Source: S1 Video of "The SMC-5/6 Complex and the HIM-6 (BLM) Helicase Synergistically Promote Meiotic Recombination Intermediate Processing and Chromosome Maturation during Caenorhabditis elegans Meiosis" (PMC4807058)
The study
The authors compare wild-type worms with mutants lacking the SMC-5/6 complex (related to cohesin and condensin), the HIM-6 helicase (the worm BLM), or both, and ask what these proteins do in meiotic DNA repair, chromosome structure and chromosome segregation.

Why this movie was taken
It is the wild-type reference for live recordings of the meiotic divisions, to be compared with similar recordings of the mutants. The caption says it covers meiosis I and II. One embryo expresses GFP-tagged histone (label GFP-HIS; grey/white), which marks chromosomes and chromatin. Embryos were dissected from the mother into isotonic medium, mounted on an agarose pad and filmed with a widefield DeltaVision microscope. Single panel. The printed clock (minutes and seconds) runs from 0' 00" to 38' 00", about 30 s per frame judging by the frame count; the methods state one image every 10 s. No scale bar is visible in the first and last frames.

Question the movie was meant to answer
How do chromosomes behave and separate during the meiotic divisions of a wild-type embryo?

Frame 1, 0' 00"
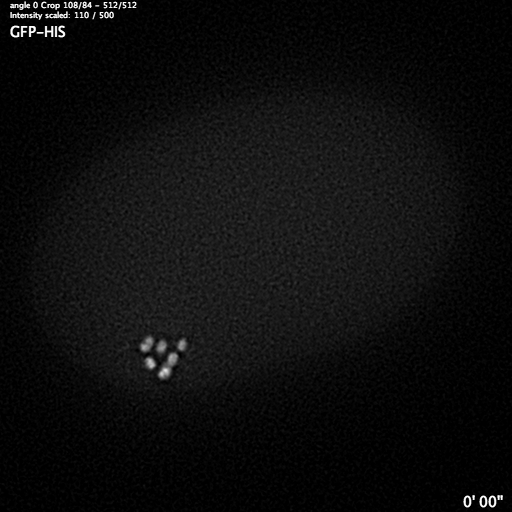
The egg is in meiosis I, with its chromosomes condensed and paired but not yet separated. GFP-histone marks six distinct bodies, matching the six bivalents expected in *C. elegans*, and several look two-lobed, as expected of joined homologs. In this species each homolog pair is normally held by one crossover plus sister-chromatid cohesion. A spindle without centrosomes, unlabelled here, aligns the bivalents. Separase then cuts cohesin in two steps, releasing homologs in meiosis I and sisters in meiosis II, and each division discards one set into a polar body. The chromosomes are holocentric, so the crossover position determines where cohesion is lost first.

The wild-type movie shows how cleanly DNA comes apart when recombination intermediates have been properly resolved. SMC-5/6 and HIM-6 are suspected to help with this, and leftover DNA links in mutants could tether separating chromosomes.

The bivalents lie together close to the cortex near one end of the egg, probably the future anterior, where a small polar body can be pinched off. They are spread out rather than in a tight plate, which suggests prometaphase, or metaphase I seen toward a pole. Faint histone signal fills the cytoplasm, probably a maternal pool of unincorporated protein. No sperm chromatin is visible; it may lie out of focus or carry little GFP-histone.

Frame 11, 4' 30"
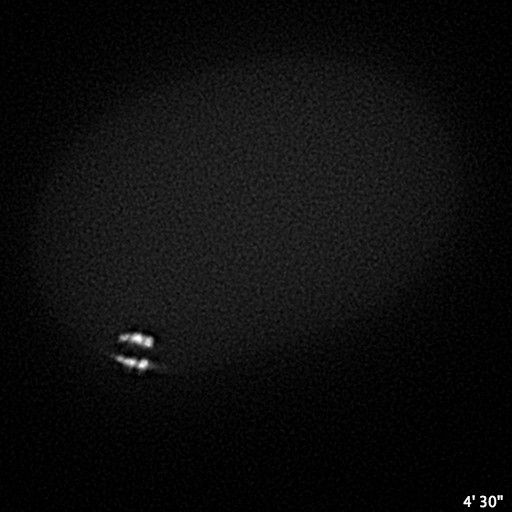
The egg has entered anaphase I and is separating its homologs. During the first two minutes the bivalents turn and draw together until their long axes run nearly parallel. This fits final alignment and spindle rotation, though the spindle is unlabelled and a changing view of it could contribute. By 3' 00" their lobes lie in two rows, a gap opens by 3' 30", and by 4' 30" two compact sets face each other, one against the cortex and the other deeper inside.

The near-synchronous split suggests that separase has cut the cohesin holding homologs together, while sister cohesion should persist. In other *C. elegans* work, microtubules growing between the sets push them outward, so the histone-free gap probably contains spindle. No chromatin bridge or laggard is visible, as expected if recombination intermediates were resolved, although ultrafine DNA links could escape detection. The cortical set is positioned to enter the first polar body, but extrusion is not yet visible.

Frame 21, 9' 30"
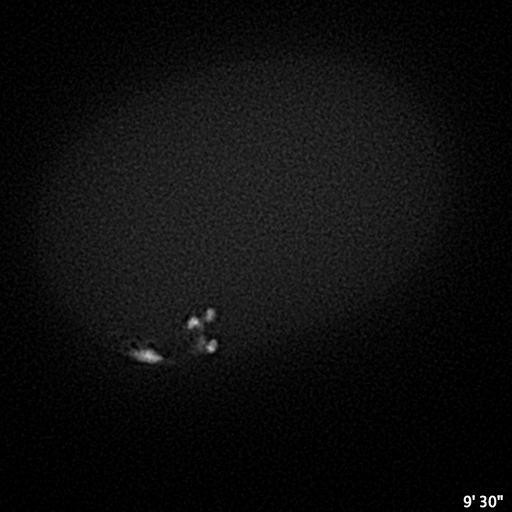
The egg finishes separating its homologs and passes straight toward meiosis II. Up to 6' 00" the two sets keep moving apart, the inner one travelling deeper while the outer flattens along the cortex, consistent with continued push from the unlabelled spindle. By 7' 00" the inner set has shifted sideways relative to the outer one, probably through rotation of the spindle or cortical remodelling during cytokinesis.

The outer set rounds up by 8' 00", then lies as a compact, flattened mass at the egg's edge. This is probably the first polar body, though no membrane marker confirms abscission. The retained set loosens, and by 9' 30" about four bodies are distinct; the rest of the expected six probably overlap or lie out of focus. These should be sister-chromatid pairs, still condensed, dispersing in prometaphase II as a new spindle assembles. They remain near the cortex, where a second polar body can form. No chromatin bridge joins the sets, strengthening the case for clean homolog separation.

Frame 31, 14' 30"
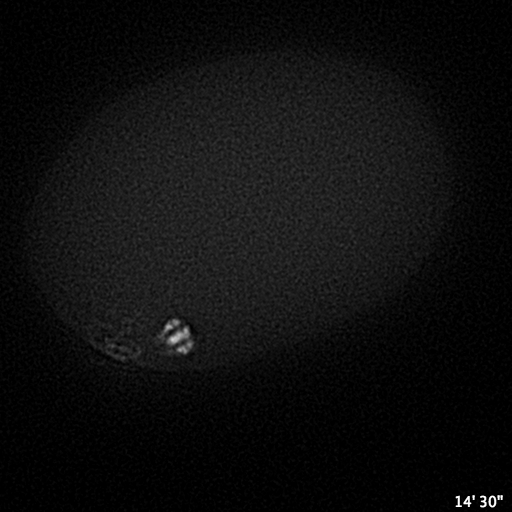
The egg gathers its retained chromosomes into an ordered meiosis II array, ready to separate sisters. By 10'30" five or six bodies are distinct, supporting the idea that the missing ones were overlapping or out of focus. They draw together by 11'00"; from 12'00" two-lobed bodies lie side by side, and by 14'30" they form a compact set of near-parallel bars. The lobes are probably sister chromatids, still joined by remaining cohesin and turned toward opposite poles of the unlabelled spindle. The bars lie obliquely, only about 35° from parallel to the nearby cortex, so the spindle does not yet appear turned to send one sister straight outward. No gap divides the lobes, so this looks like late prometaphase or metaphase II.

The presumed first polar body loses most of its histone signal between 9'30" and 10'30" and is a faint trace afterward, while the retained chromosomes stay bright. General bleaching is therefore unlikely; the polar body has probably left focus rather than lost its chromatin this quickly.

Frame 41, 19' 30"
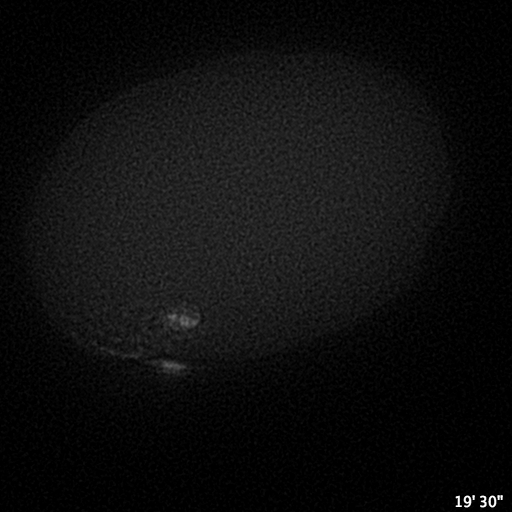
The egg completes anaphase II, turning its chromosome array to face the cortex and then keeping one haploid set. Between 14'30" and 16'00" the axis along which sisters part swings by about 55–60°, from oblique to perpendicular to the cortex. The lobes form a ring at 15'00", so some of this turn probably passes through depth. In other *C. elegans* work the meiotic spindle shortens and rotates as anaphase starts (PMC10775986), which fits, although the spindle is unlabelled. By 15'30" the array has split into two groups, and by 16'00" each is a compact band with a clear gap between them. Separase has probably cut the cohesin that survived meiosis I. The outer set then stays at the cortex while the inner one moves deeper, more than doubling the gap by 19'30", consistent with spindle elongation. The outer set should enter the second polar body, though its closure cannot be seen.

No laggard or bridge is visible between the sets; the faint line beside the outer set follows the egg's edge. Between 18'30" and 19'30" both sets dim and blur, and the inner one broadens into a rounded, mottled patch. This probably marks the start of decondensation toward a maternal pronucleus, but the simultaneous loss in both sets could also reflect defocus.

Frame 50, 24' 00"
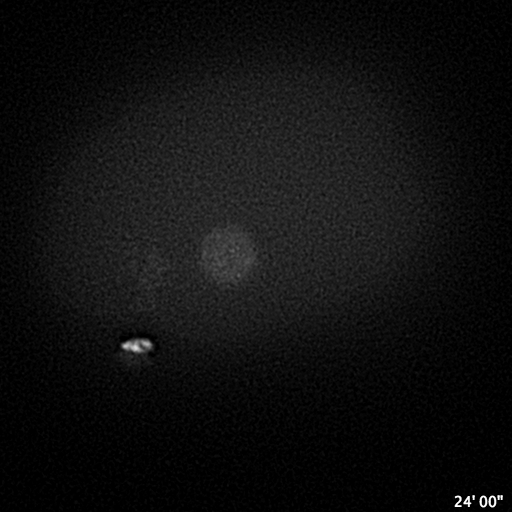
The egg has left meiosis and is turning its retained haploid set into a maternal pronucleus. The mottled inner set becomes a smooth patch by about 21'00" and, by 22'00"–22'30", a round, evenly filled nucleus. By 24'00" it is nearly twice as wide as the 19'30" patch. This strengthens the case for decondensation, although defocus clearly contributes around 21'30". Falling CDK activity probably lets chromatin unpack inside a new nuclear envelope, which imports protein and swells, spreading GFP-histone through a larger volume.

From 22'00" to 24'00" the pronucleus also moves inward and away from the compact cortical chromatin, which stays in place. Earlier movement is not established, because up to 21'00" the outer sister set shifts along with it. In *C. elegans*, dynein and microtubules later carry it to the sperm pronucleus, which is not identifiable here.

After refocusing, a compact, bright chromatin body sits at the egg's edge. It lies close to where the first polar body was last seen and more than its own length from the outer sister set's last position, so it is more likely the first polar body than the second, though neither was followed continuously. No chromatin bridge links it to the pronucleus.

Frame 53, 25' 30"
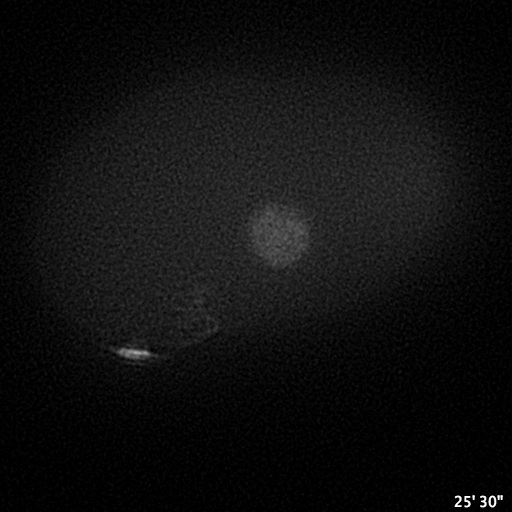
The maternal pronucleus travels away from the presumed polar body and toward the far end of the egg, widening only slightly. Their separation grows by nearly half in 90 seconds, always in one direction, with the largest step in the first 30 seconds. This fits directed migration: in *C. elegans*, dynein pulls the maternal pronucleus along microtubules from the sperm centrosomes, usually near the future posterior. Neither is labelled here, and no sperm pronucleus can be identified. Part of the displacement could come from the egg rolling, because its outline and a faint patch near the cortex shift too.

The pronucleus stays round and evenly filled with GFP-histone, as expected of decondensed interphase chromatin. The bright body's chromatin, by contrast, stays compact at the egg's edge, although its change from a textured oval to a thin bar probably reflects turning or defocus. The faint patch sharpens into a small curved outline just inside the egg's edge; it could be another polar body or a cortical fold, but its weak signal cannot decide.

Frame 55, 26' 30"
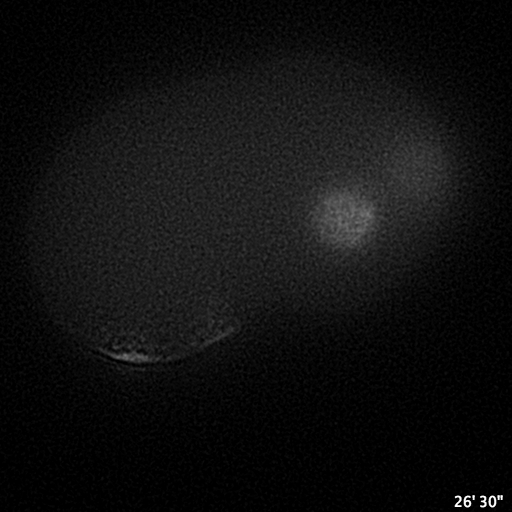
The maternal pronucleus speeds up toward the far end of the egg, where a second, diffuse patch of GFP-histone is now visible. This patch is probably the sperm pronucleus, until now out of focus or too faint to identify, which supports that end being the future posterior. The patch stays almost in place while the maternal pronucleus closes more than a quarter of the gap between 26' 00" and 26' 30".

The maternal pronucleus moves more than twice as far in those 30 seconds as in the previous 30. That favours directed transport over egg rolling, since the chromatin at the opposite edge barely shifts. In *C. elegans*, such acceleration occurs when sperm asters' microtubules reach the pronucleus and dynein pulls it in; neither is labelled here. Its size hardly changes.

The presumed polar body blurs into an arc along the cortex, probably through refocusing. The faint curved outline now merges with that edge, favouring a cortical fold over another polar body.

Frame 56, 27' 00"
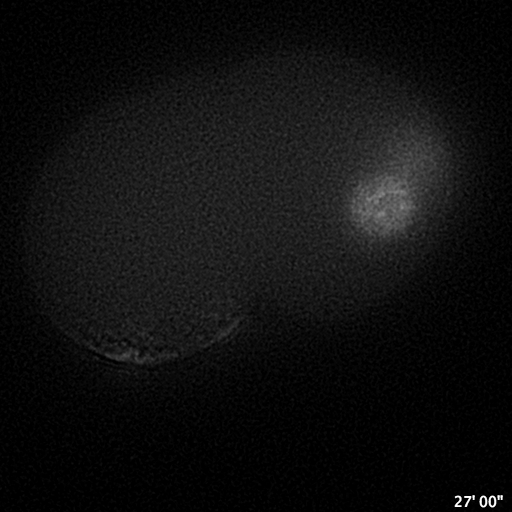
The maternal pronucleus reaches the edge of the presumed sperm pronucleus, so the two are about to meet. It travels about as fast as in the previous 30 seconds, closing roughly another quarter of the distance between their centres, and their GFP-histone signals now touch or overlap in projection. The sperm patch remains diffuse, probably out of focus, so membrane contact cannot be judged. The maternal pronucleus still does most of the moving, consistent with dynein hauling it toward the sperm asters.

The maternal chromatin now shows brighter streaks and spots instead of an even fill. In *C. elegans*, chromosomes begin condensing for the first mitosis around pronuclear migration, so this may be early prophase, although sharper focus could also reveal texture.

The egg's outline is indented where the faint cortical line ends, near mid-length. Given the timing, the fold is probably the pseudocleavage furrow, a transient actomyosin constriction that accompanies anterior–posterior polarization.

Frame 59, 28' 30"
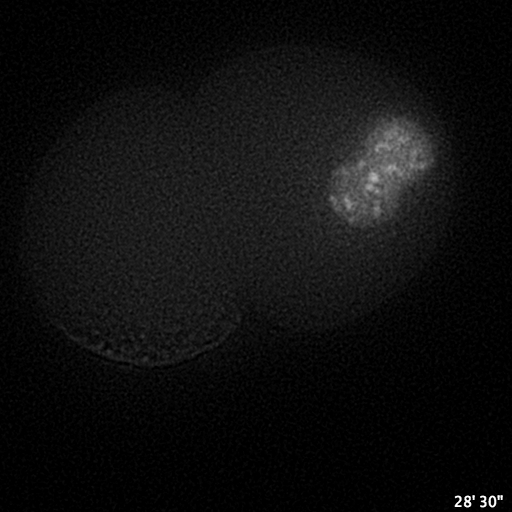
The maternal pronucleus ends its fast run against the presumed sperm pronucleus. The diffuse patch sharpens by 28' 30" into a round, chromatin-filled nucleus of similar size, strongly supporting that identity. The two now press together or overlap in projection, but each keeps its own outline, so the parental genomes remain in separate lobes. The joined pair has also shifted slightly back toward the egg's middle, perhaps the start of centration, in which dynein moves the pronuclei and their centrosomes together. Refocusing makes the sperm pronucleus's share of that shift uncertain.

The maternal chromatin changes from fine grains at 27' 30", when already well focused, to coarser clumps and bright foci by 28' 30". This strengthens the case for prophase condensation; the sperm chromatin is granular but less clumped.

The egg also indents on its opposite side from 27' 30", roughly facing the first indentation. An ingression from both sides supports a pseudocleavage furrow, since the chromosomes have not yet separated in mitosis.

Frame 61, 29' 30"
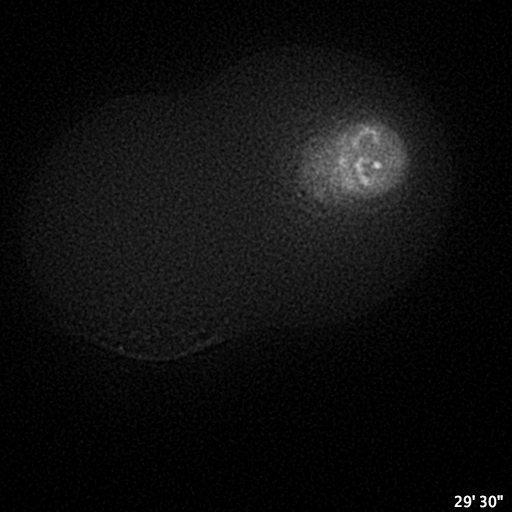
The joined pronuclei move back toward the egg's middle and swing as they go, which strengthens the case for centration. The sperm pronucleus, well focused throughout, shifts steadily inward, so refocusing cannot explain its movement. The line joining the pronuclei swings by about 30° in projection and lies along the egg's long axis by 29'30". The maternal pronucleus, on the inner side, overlaps the other more and blurs by then, suggesting that the pair tilts in depth rather than fuses. In *C. elegans*, dynein centres and rotates the pronuclei and centrosomes together to align the first spindle. The unlabelled centrosomes usually sit at the interface between the pronuclei, so this swing would leave them across the long axis and is not yet the aligning rotation.

The sperm chromatin now condenses visibly, from grains to curved threads by 29'00", then sharp arcs and a bright spot by 29'30". It is therefore probably catching up with the maternal chromatin in prophase. A hazy histone pool still fills its round outline, suggesting a largely intact nuclear envelope.

Both cortical indentations become shallow by 29'30". This relaxation without division strongly supports a pseudocleavage furrow.

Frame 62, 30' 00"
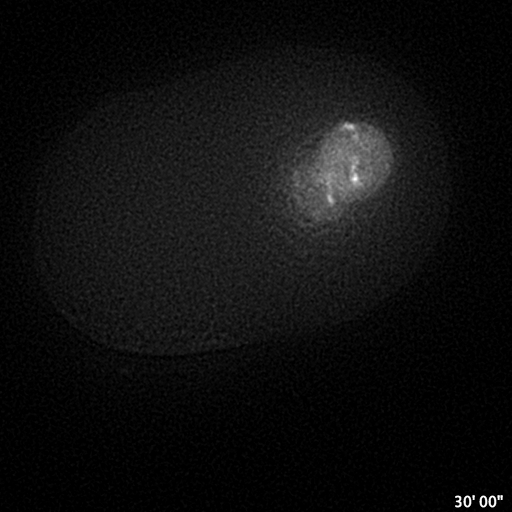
The joined pronuclei keep centring while their chromosomes condense further, but the pair swings back instead of turning on. The sperm pronucleus moves a little closer to the egg's middle, and the line joining the two pronuclei, along the egg's long axis at 29'30", returns by roughly 30° in projection to about its orientation at 28'30". A rocking or tilt in depth explains this better than steady progress in the dynein-driven rotation. In *C. elegans*, the final spindle lies along the egg's long axis; with the centrosomes at the interface, the pair would have to lie across that axis. It still lies closer to the axis than across it, so rotation is probably incomplete.

The sperm chromatin changes from curved threads to a few short, bright segments, one against the nuclear edge, and a bright rod also appears in the maternal lobe near the interface. This fits advancing prophase, but a new focal plane may cut different chromosomes. Diffuse GFP-histone still fills both lobes, so the envelopes probably remain largely intact.

The egg's outline smooths further, completing the relaxation expected after pseudocleavage.

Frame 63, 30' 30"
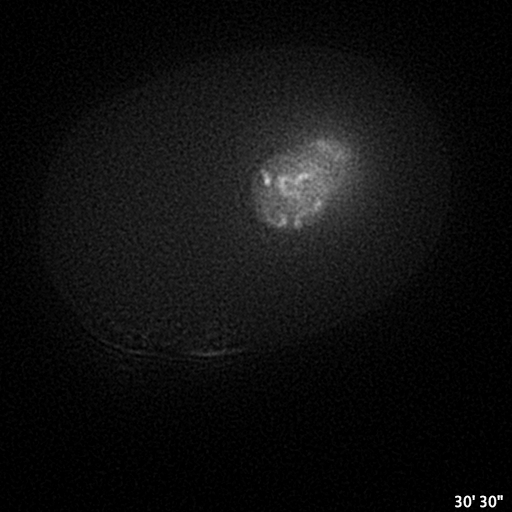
The joined pronuclei keep centring, and faster than in the previous 30 seconds: both lobes shift together, covering about two-fifths of the remaining distance to the egg's middle while the egg's outline stays nearly in place. That shared movement fits dynein hauling the pronuclei and their centrosomes as one unit. The line joining the lobes hardly turns in projection, so rotation has paused or is proceeding in depth.

The maternal pronucleus is now the sharper lobe, and its chromatin forms a short bright rod near the leading edge, curved threads inside and several segments along the nuclear edge. Both parental genomes have therefore been seen as condensed chromosomes, supporting prophase in each. The sperm lobe's smoother chromatin probably reflects defocus, through tilt or refocusing, rather than decondensation.

Diffuse GFP-histone still fills the two-lobed outline and the chromosomes have not gathered at the interface, so nuclear envelope breakdown is probably yet to come.

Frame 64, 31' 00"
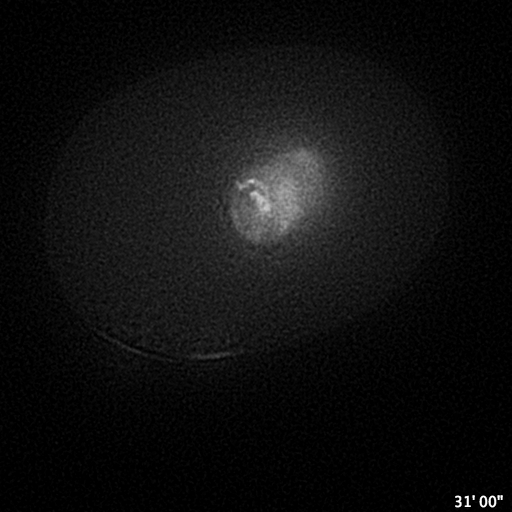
The joined pronuclei have nearly reached the egg's middle, both lobes moving inward together and covering about half of the remaining distance in 30 seconds. The egg's outline barely shifts, so the cytoplasmic transport machinery, probably dynein acting on astral microtubules, is still carrying the pair as a unit. The line joining the lobes turns only slightly in projection, and the pair remains oblique to the egg's long axis, so centration is outpacing any rotation visible in this view.

In the maternal pronucleus, GFP-histone now marks a bent, thin segment near the leading edge and a thicker rod deeper inside. These fit well-condensed prophase chromosomes, although the rod could be two overlapping ones. The segments seen earlier along the nuclear edge have probably left the focal plane, because decondensation is unlikely this late in prophase. The sperm lobe remains smooth and blurred, so its condensation cannot be compared.

Diffuse histone still fills both lobes, giving no sign yet of nuclear envelope breakdown.

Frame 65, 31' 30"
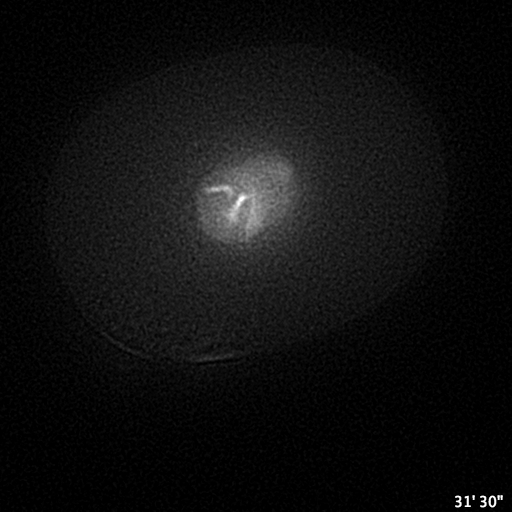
The joined pronuclei complete most of their centration, carrying both genomes to about the egg's middle by 31' 30". The two lobes again shift together at roughly their previous speed while the egg's outline stays nearly still, so the transport machinery, probably dynein on astral microtubules, shows no clear slowing before arrival. The line joining the lobes hardly turns and still lies closer to the egg's long axis than across it. If the unlabelled centrosomes sit at the interface, as is usual in *C. elegans*, rotation remains incomplete or is proceeding in depth.

The maternal pronucleus now shows three condensed segments: one near the leading edge, a brighter rod deeper inside, and a fainter strand near the interface. These fit whole prophase chromosomes seen along part of their length. The rod lies almost across its earlier direction, so it may have swung or been replaced by another chromosome entering focus. GFP-histone haze still fills a defined two-lobed outline, so the envelopes probably remain largely intact.

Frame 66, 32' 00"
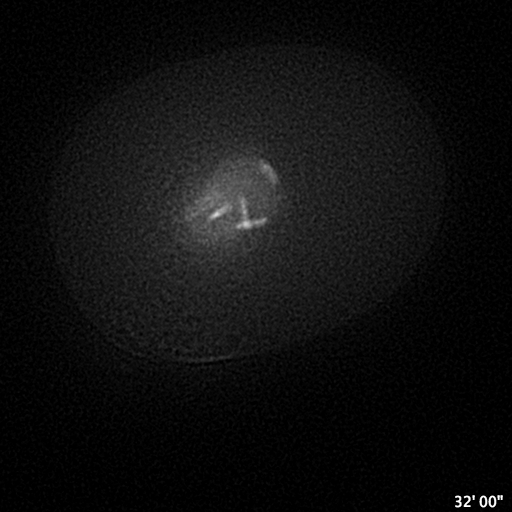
The joined pronuclei have essentially finished centring and now drift only slightly past the egg's middle, at less than their earlier pace, while the sperm chromosomes come into view as condensed rods. In the sperm pronucleus, GFP-histone marks a short segment along the far nuclear edge and two straight rods meeting in a T near the interface, which probably belong to this lobe. They are more likely two overlapping chromosomes than one branched one. The sperm lobe's recent smoothness was therefore probably defocus, and both genomes appear to be in late prophase. A shorter rod lies in the maternal lobe or at the interface.

The diffuse histone haze dims, and the maternal outline becomes indistinct. In *C. elegans*, nuclear envelopes become permeable at about this stage and release unincorporated histone, but a focal shift toward the sperm lobe could produce the same loss. The sperm lobe keeps a rounded edge and the chromosomes remain scattered, so envelope breakdown is possible but not established.

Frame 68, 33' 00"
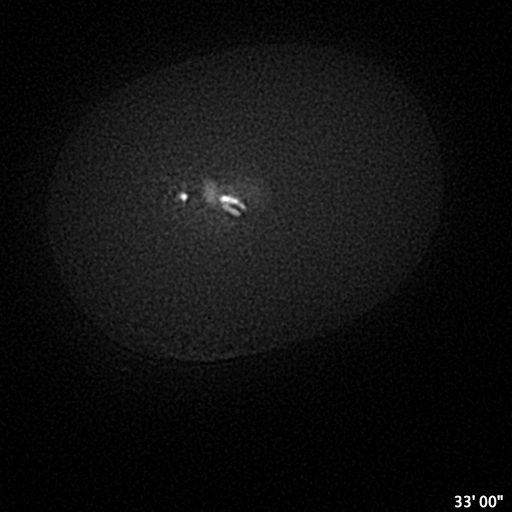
The zygote's pronuclei lose their contained histone pool and their chromosomes begin gathering between them, so the egg has probably entered prometaphase of the first mitosis. By 32' 30" the GFP-histone haze has largely gone from both lobes even though sharp rods remain in focus. This favours leakage through permeable nuclear envelopes over the focal shift considered earlier. Chromosomes still trace a rounded outline then, but by 33' 00" that outline is gone too. In *C. elegans*, the envelopes first become leaky near the centrosomes, and remnants between the pronuclei persist until about anaphase, so complete breakdown cannot be inferred.

The visible chromosomes also draw into a much narrower zone near the egg's middle, probably as spindle microtubules capture them. Two rods lie nearly parallel beside a blurred mass, more likely neighbouring chromosomes than separating sisters. One compact bright body remains apart, probably a chromosome seen end-on that has not yet congressed. No complete metaphase plate is visible.

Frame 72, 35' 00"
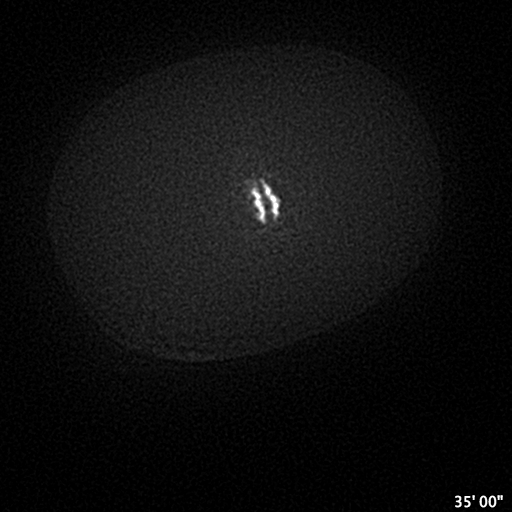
The zygote completes congression and enters anaphase of its first mitosis, separating sister chromatids. By 33' 30" GFP-histone marks one jagged row, with no body left apart, so the outlying chromosome has probably joined. The row tightens into a straight metaphase plate by 34' 30", then splits into two parallel plates by 35' 00". This abrupt split fits checkpoint release and separase cutting cohesin. The plates stay parallel and bar-like, as expected of holocentric chromosomes pulled along their length, and no bridge or laggard is evident.

Meanwhile the plate turns by roughly 45°, ending nearly across the egg's long axis. The unlabelled spindle has therefore probably swung onto that axis, completing the rotation that seemed unfinished earlier. The chromosomes also cross the egg's middle, probably toward the sperm's end. In *C. elegans*, stronger cortical dynein pulling at the posterior displaces the spindle this way, preparing an unequal division. No cleavage furrow is visible yet.

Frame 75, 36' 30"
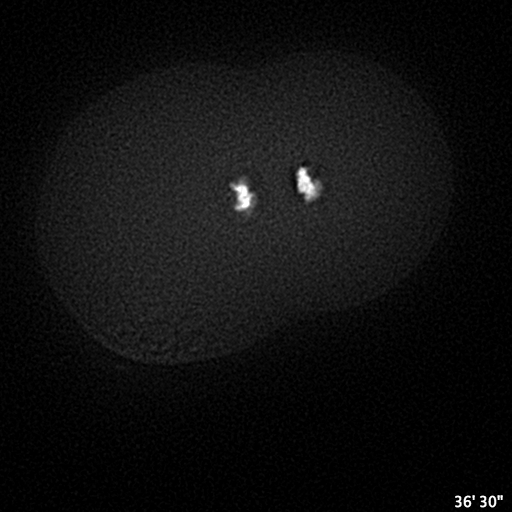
The zygote finishes separating its sister genomes and begins cytokinesis. The gap between the two GFP-histone sets roughly triples by 35' 30", then grows more slowly, reaching nearly five times its original width by 36' 30". This fits fast spindle elongation driven by cortical dynein pulling on the asters. At first both sets shift toward the presumed posterior, the leading one much farther, as expected from stronger posterior pulling; afterward the pair drifts partly back.

Each plate shortens and thickens. The anterior set's ends bend poleward, probably wrapping around its centrosome as the genome compacts toward telophase. No bridge or laggard appears.

By 36' 30" the cortex indents on both sides, in line with the spindle midzone, while the egg lengthens. Unlike pseudocleavage, this furrow lies between separated chromosomes, so it is probably the RhoA-driven actomyosin cleavage furrow. The larger half lies anteriorly, consistent with an unequal division into AB and P1, but ingression is still shallow.

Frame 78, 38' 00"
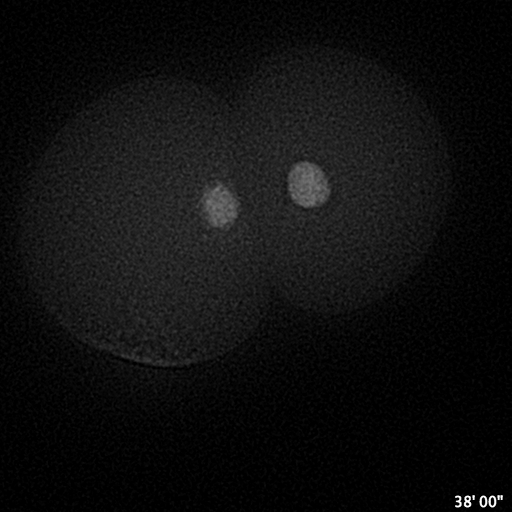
The zygote re-forms a nucleus on each side of the deepening cleavage furrow. Between 36' 30" and 37' 30" the compact GFP-histone sets loosen into mottled ovals, and by 38' 00" they are rounder, smoother and dimmer nuclei. Falling CDK1 activity probably allows chromatin to decondense and envelopes to reassemble, while nuclear import swells the nuclei and spreads histone through more volume. The anterior nucleus has the hazier edge, probably from partial defocus, so their sizes cannot be compared reliably.

The nuclei also draw about 40% farther apart, mostly because the anterior one moves away from the midzone. The cortex ingresses on both sides between them, consistent with actomyosin constriction. The larger anterior half should become AB and the smaller posterior half P1, but no continuous boundary is visible, so cytokinesis may be unfinished.

No bridge, laggard or micronucleus is seen. The wild-type egg has thus passed from meiosis through its first mitosis without visible chromatin tethers, although this marker would miss ultrafine links.

